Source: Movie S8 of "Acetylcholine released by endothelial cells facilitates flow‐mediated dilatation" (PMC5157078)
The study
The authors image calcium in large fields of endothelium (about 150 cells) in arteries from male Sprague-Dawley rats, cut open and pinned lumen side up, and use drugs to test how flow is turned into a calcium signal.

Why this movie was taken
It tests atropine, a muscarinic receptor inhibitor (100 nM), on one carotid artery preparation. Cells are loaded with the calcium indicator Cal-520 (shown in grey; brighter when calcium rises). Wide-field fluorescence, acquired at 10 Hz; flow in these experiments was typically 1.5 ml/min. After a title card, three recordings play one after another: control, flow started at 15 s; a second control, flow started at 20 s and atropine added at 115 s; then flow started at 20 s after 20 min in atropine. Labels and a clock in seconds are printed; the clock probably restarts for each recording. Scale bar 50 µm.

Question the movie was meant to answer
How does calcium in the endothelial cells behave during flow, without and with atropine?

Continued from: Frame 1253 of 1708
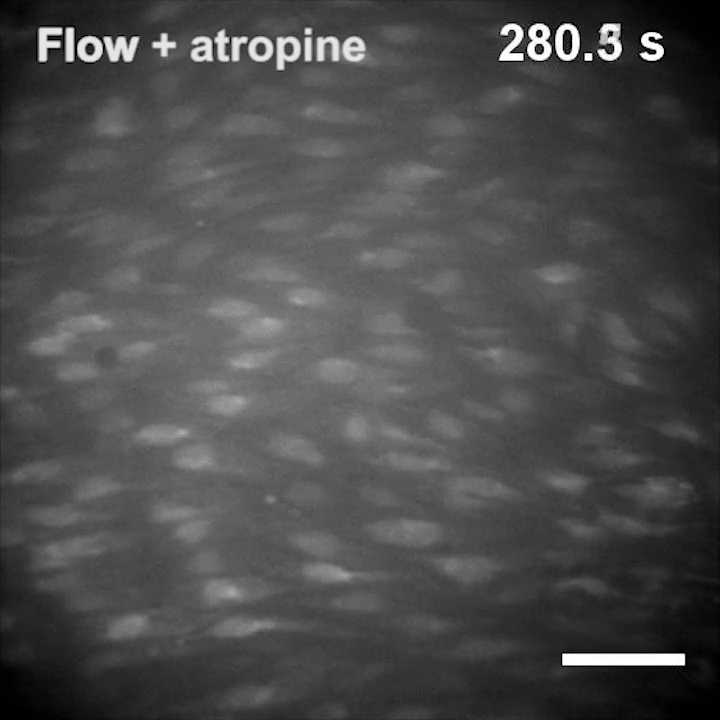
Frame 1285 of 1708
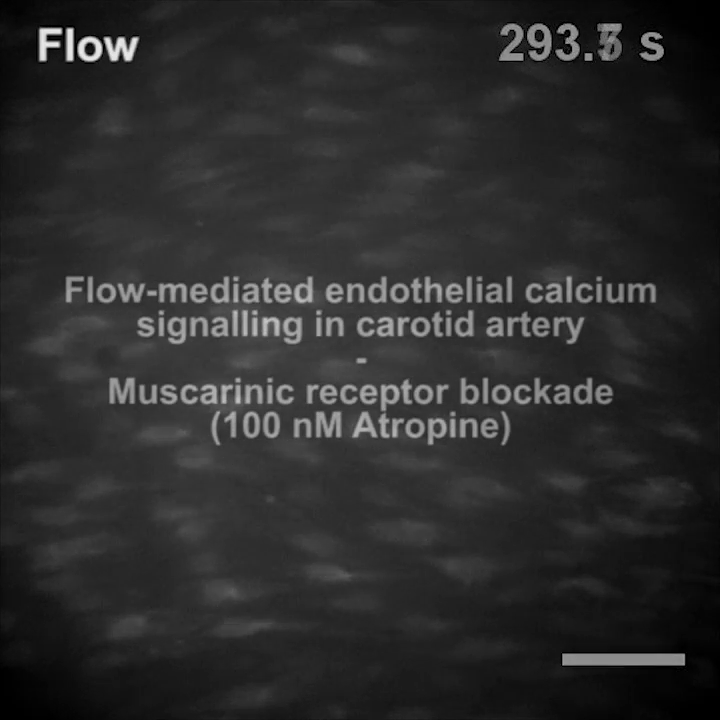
The endothelium remains almost silent under flow from 280.5 to 293.5 s, near the end of the run and about 175 s after atropine was added. The central pair and the other repeat responders stay near baseline in Cal-520, and the same minority keeps its steady brightness.

The silence is not absolute. The cell toward the upper edge that has fired weakly throughout atropine does so once more near 289 s, brightening by about 12% for roughly a second with no neighbours joining in. Its calcium store and release machinery, or a local entry pathway, still work, so atropine has removed most of the drive rather than the cells' capacity to signal. The trigger could be occasional spontaneous IP3 receptor opening, calcium entry or incomplete receptor block; these events cannot separate them.

The general darkening is a dissolve, and the loss of "atropine" from the label does not mean the drug was washed out.

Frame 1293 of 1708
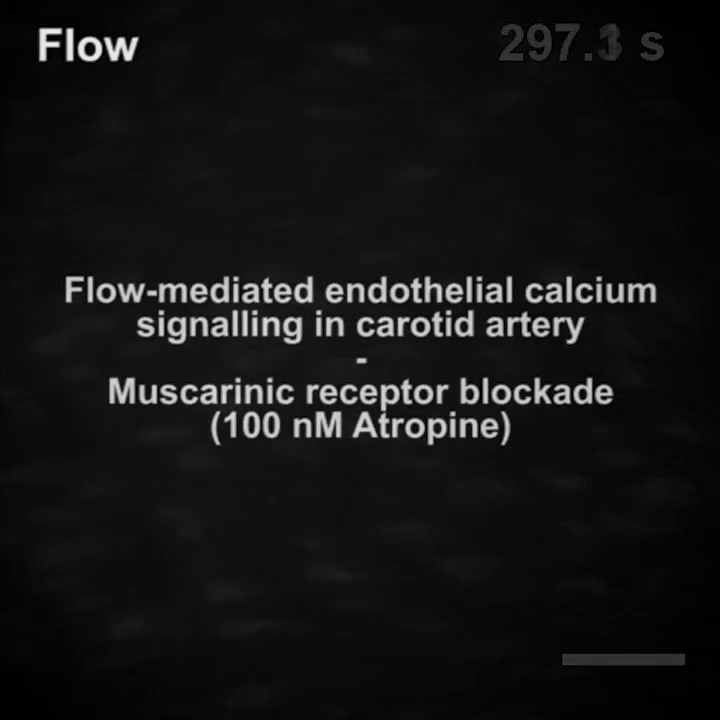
The endothelium shows no new calcium transients from 293.5 to about 297 s, roughly 180 s after atropine was added, with flow still on. Every cell dims together with the scale bar as the next title appears, so the darkening is not calcium clearance. In the matching dissolve of the first control, individual cells still flared against the fading field; here none does, which fits continued muscarinic block, although these last seconds could hide small rises.

The cell toward the upper edge that fired weakly near 289 s is quiet too. A few seconds without an event is within its irregular spacing, so this gap does not show that its activity has ended. The next run, restarting flow after 20 min in atropine, will test whether the onset burst is also lost.

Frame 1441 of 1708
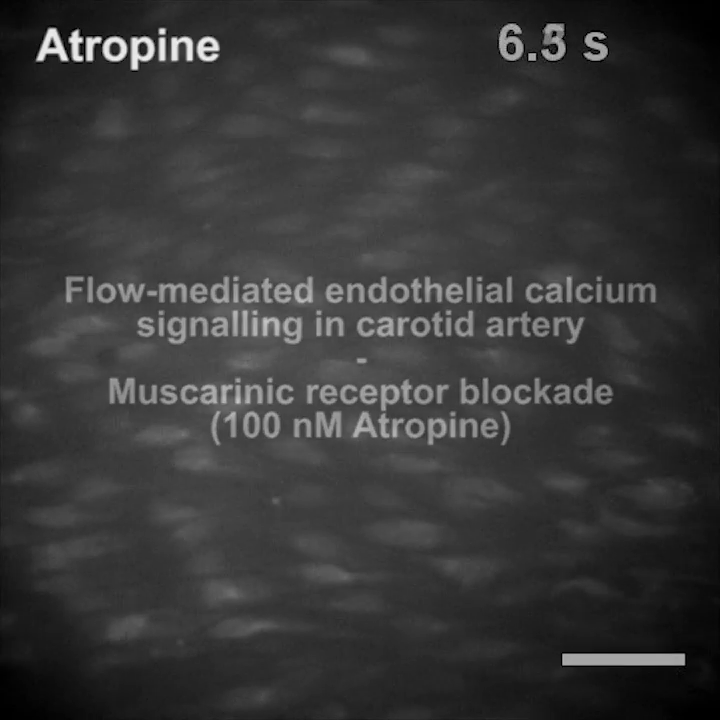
The endothelium is at rest at about 6.5 s of the third recording, after 20 min in atropine and before flow restarts at a nominal 20 s. No cell shows the bright, fully filled Cal-520 signal of a flow response, so prolonged muscarinic block has not visibly driven calcium up. The half-cleared title prevents a precise comparison of resting levels.

The cells remain elongated, aligned and dye-loaded, and many of the brighter ones toward the lower part of the sheet match those seen before the gap. Gross cell loss or dye loss is therefore unlikely to explain a failed response. One rounded cell at the side edge is just beginning to brighten against its surroundings, by about 15%, although there is no flow yet. That would be spontaneous calcium activity in the presence of atropine, but a single sample in the fade is weak evidence.

The gap probably let atropine equilibrate with its receptors and, if flow was stopped, gave the cells time to recover from prolonged stimulation. A missing onset burst would then favour block over simple fatigue.

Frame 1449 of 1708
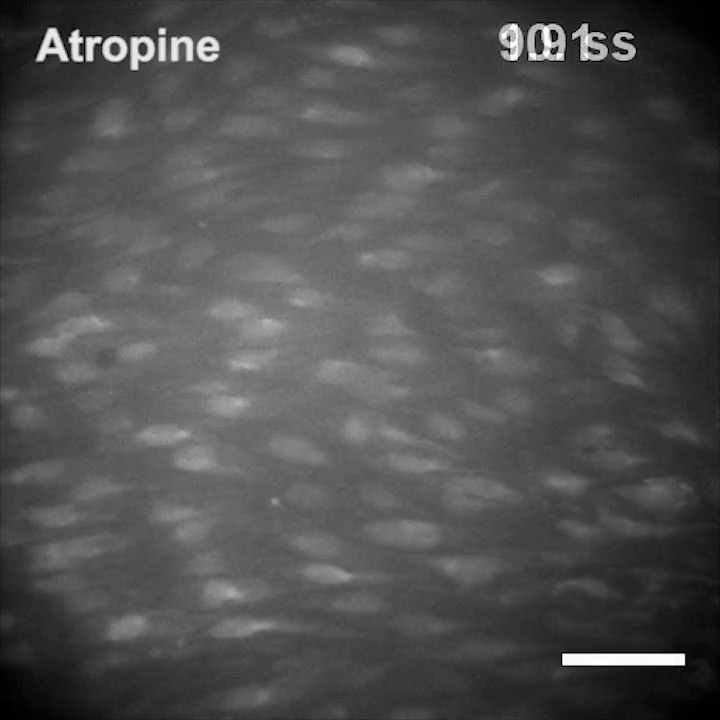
Almost all of the endothelium stays at rest in atropine from about 6.5 to 10 s, before flow restarts, but one cell fires without it. The rounded cell at the side edge peaks near 7.7 s, about 30 to 35% above its earlier Cal-520 level, and is back near rest by 10 s, while its neighbours only brighten in step with the scale bar as the title clears. This is a real calcium transient. It needs neither flow nor, apparently, muscarinic receptors, and shows that at least this cell can still release or admit calcium after 20 min of atropine. No neighbour follows, so it stays private to that cell.

The brighter cells now visible near the centre were partly hidden by lettering, and they do not fill out to their tapered ends as the flow responders did.

Quiet before flow also occurred in both controls, so the rest of the sheet says nothing yet about block. It does give a clear, intact, dye-loaded baseline: in the controls, the burst came within about 3 to 5 s of flow reaching the tissue, and that is the window to watch.

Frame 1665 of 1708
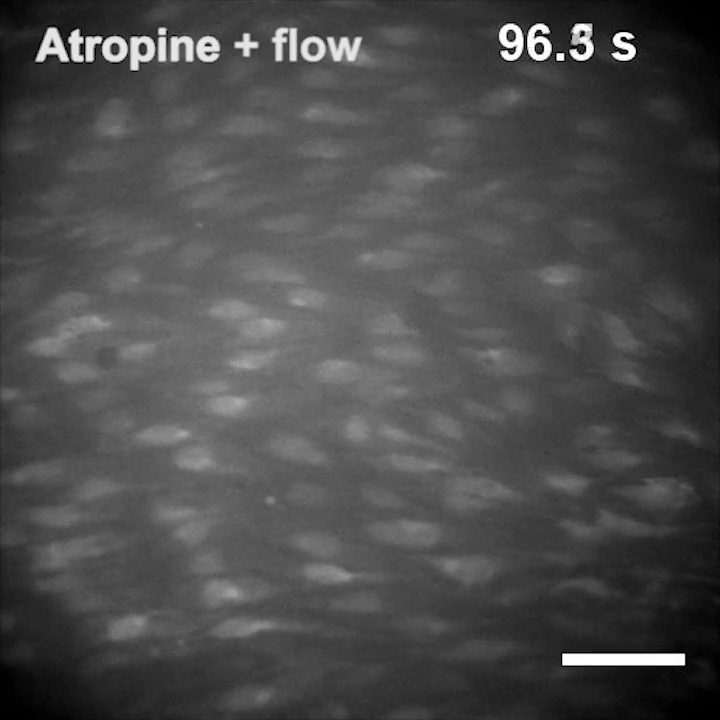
The endothelium does not respond when flow restarts after 20 min in atropine: the onset burst is lost, as well as the later oscillations. The whole field dims by about 3% from roughly 16 to 20 s, the same small change that preceded the burst in both controls, so flow probably did reach the cells. Yet at 24.5 s no cell has flared in Cal-520, whereas in the controls more than half had brightened by this delay. None fires up to 96.5 s either, including the central pair and the two cells that kept signalling weakly under atropine in the previous run.

Muscarinic receptors therefore seem necessary both to start and to sustain the response. Flow probably makes endothelial cells release acetylcholine, which drives IP3 production and calcium release; shear alone produces no visible cell-wide rise, though faint entry in thin margins could escape notice.

The cells can still signal in principle. Just before flow, at about 12.5 to 13.7 s, the side-edge cell gives a second spontaneous transient, about 20% high; it stops as flow begins. Near-identical bursts in the two controls and rest before this run make fatigue less likely. Lasting run-down is not fully excluded, because nothing here shows recovery after washout.

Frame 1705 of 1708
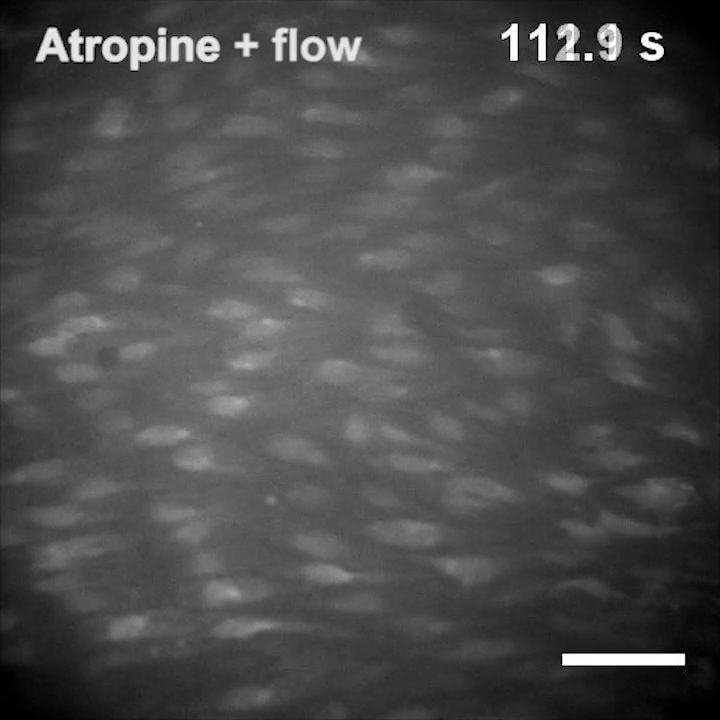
The endothelium stays silent under flow to about 113 s, some 93 s after flow restarted in atropine. No cell flares in Cal-520, and the steadily brighter cells hold their levels apart from a slow, shared fading that probably reflects dye bleaching. At a matching time in the first control about 20 cells were bright at any moment and the fastest fired every 6 to 7 s, so ordinary transients could not have slipped by unseen.

No delayed, muscarinic-independent response has visibly emerged. The simplest reading remains that flow makes acetylcholine available locally and muscarinic receptors drive IP3-mediated release, although the movie shows neither the transmitter nor its source.

With one preparation and no washout, lasting run-down stays possible. The near-identical responses in the two controls, the loss of firing around the addition of atropine and then of the onset burst after the gap favour block. The spontaneous transients seen in a few cells under atropine support this, since they show that calcium signalling itself was not abolished.

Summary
The endothelium of this opened carotid artery was quiet before flow, apart from a steadily brighter minority of cells. In the first control, Cal-520 rose at a few foci by 19.3 s, about 3 to 4 s after flow reached the tissue, and more than half of the cells had brightened within another 5 s. The most active cells then oscillated regularly for about 100 s, many every 6 to 7 s and others every 8 to 12 s, on top of a modest sustained rise. The second control repeated this almost cell for cell. Its activity began to fall at about 107.5 s, shortly before the atropine label near 112 s (nominal 115 s); oscillations had stopped by about 118 s and calcium settled over the next 20 to 30 s. Two cells still gave small, irregular transients under atropine. After 20 min in atropine, one cell fired spontaneously before flow, but flow evoked no visible response up to 113 s.

The likely chain is that flow makes acetylcholine available locally, muscarinic receptors drive IP3 production, and IP3 releases stored calcium, which pumps then clear. The movie points to an atropine-sensitive step; the transmitter, IP3 and calcium source are inferred from other work. In rat carotid, acetylcholine evokes oscillations in most cells from an IP3-sensitive store (PMC4836367).

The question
During flow without atropine, calcium rises in most cells as a burst and then oscillates, in step only between some close neighbours (frames 177 to 409; second control, 605 to 821). Around the addition of atropine the oscillations shrink and stop although flow continues (821 to 1037), and large ones do not return (1253). When flow restarts in atropine, both the burst and the oscillations are absent (1665 and 1705), although the slight dimming that accompanies flow in the controls is still there. The movie answers clearly how calcium behaves in this preparation. It answers only partly why: the fall began a few seconds before the label, and there is no washout or other agonist. Run-down alone is unlikely, because the second control matched the first and a drug-free carotid in another movie of this study fires for nearly 5 min. A mesenteric preparation in a further movie also loses its large response in atropine. Small signals in thin cell margins could be missed.

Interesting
1. The same cells lead, follow and stay dim in both controls, in nearly the same order and to nearly the same height. Very sure of the repeat, unsure of the cause. M3 receptor density is a candidate, since it is higher in regions of this endothelium that are more sensitive to acetylcholine (PMC4836367). Test: map responses to flow and to graded acetylcholine, then stain the same cells for M3.

2. Cells oscillate at their own interval, and the intervals tend to be kept from one control to the next; close pairs peak within about a second of each other while distant cells do not. This could be gap-junction coupling or a shared local transmitter. Moderately sure of the timing, which is sampled at about 1.2 s. Test: analyse phase at the full 10 Hz, with and without gap-junction block, and uncage IP3 in one partner.

3. A few cells still give transients in atropine, one of them before flow. The block therefore seems to remove the flow drive and leave some capacity to signal. Sure of the events, unsure of their source. Test: repeat in atropine with IP3 receptor block, calcium-free solution or IP3 uncaging, then wash the drug out and restart flow.

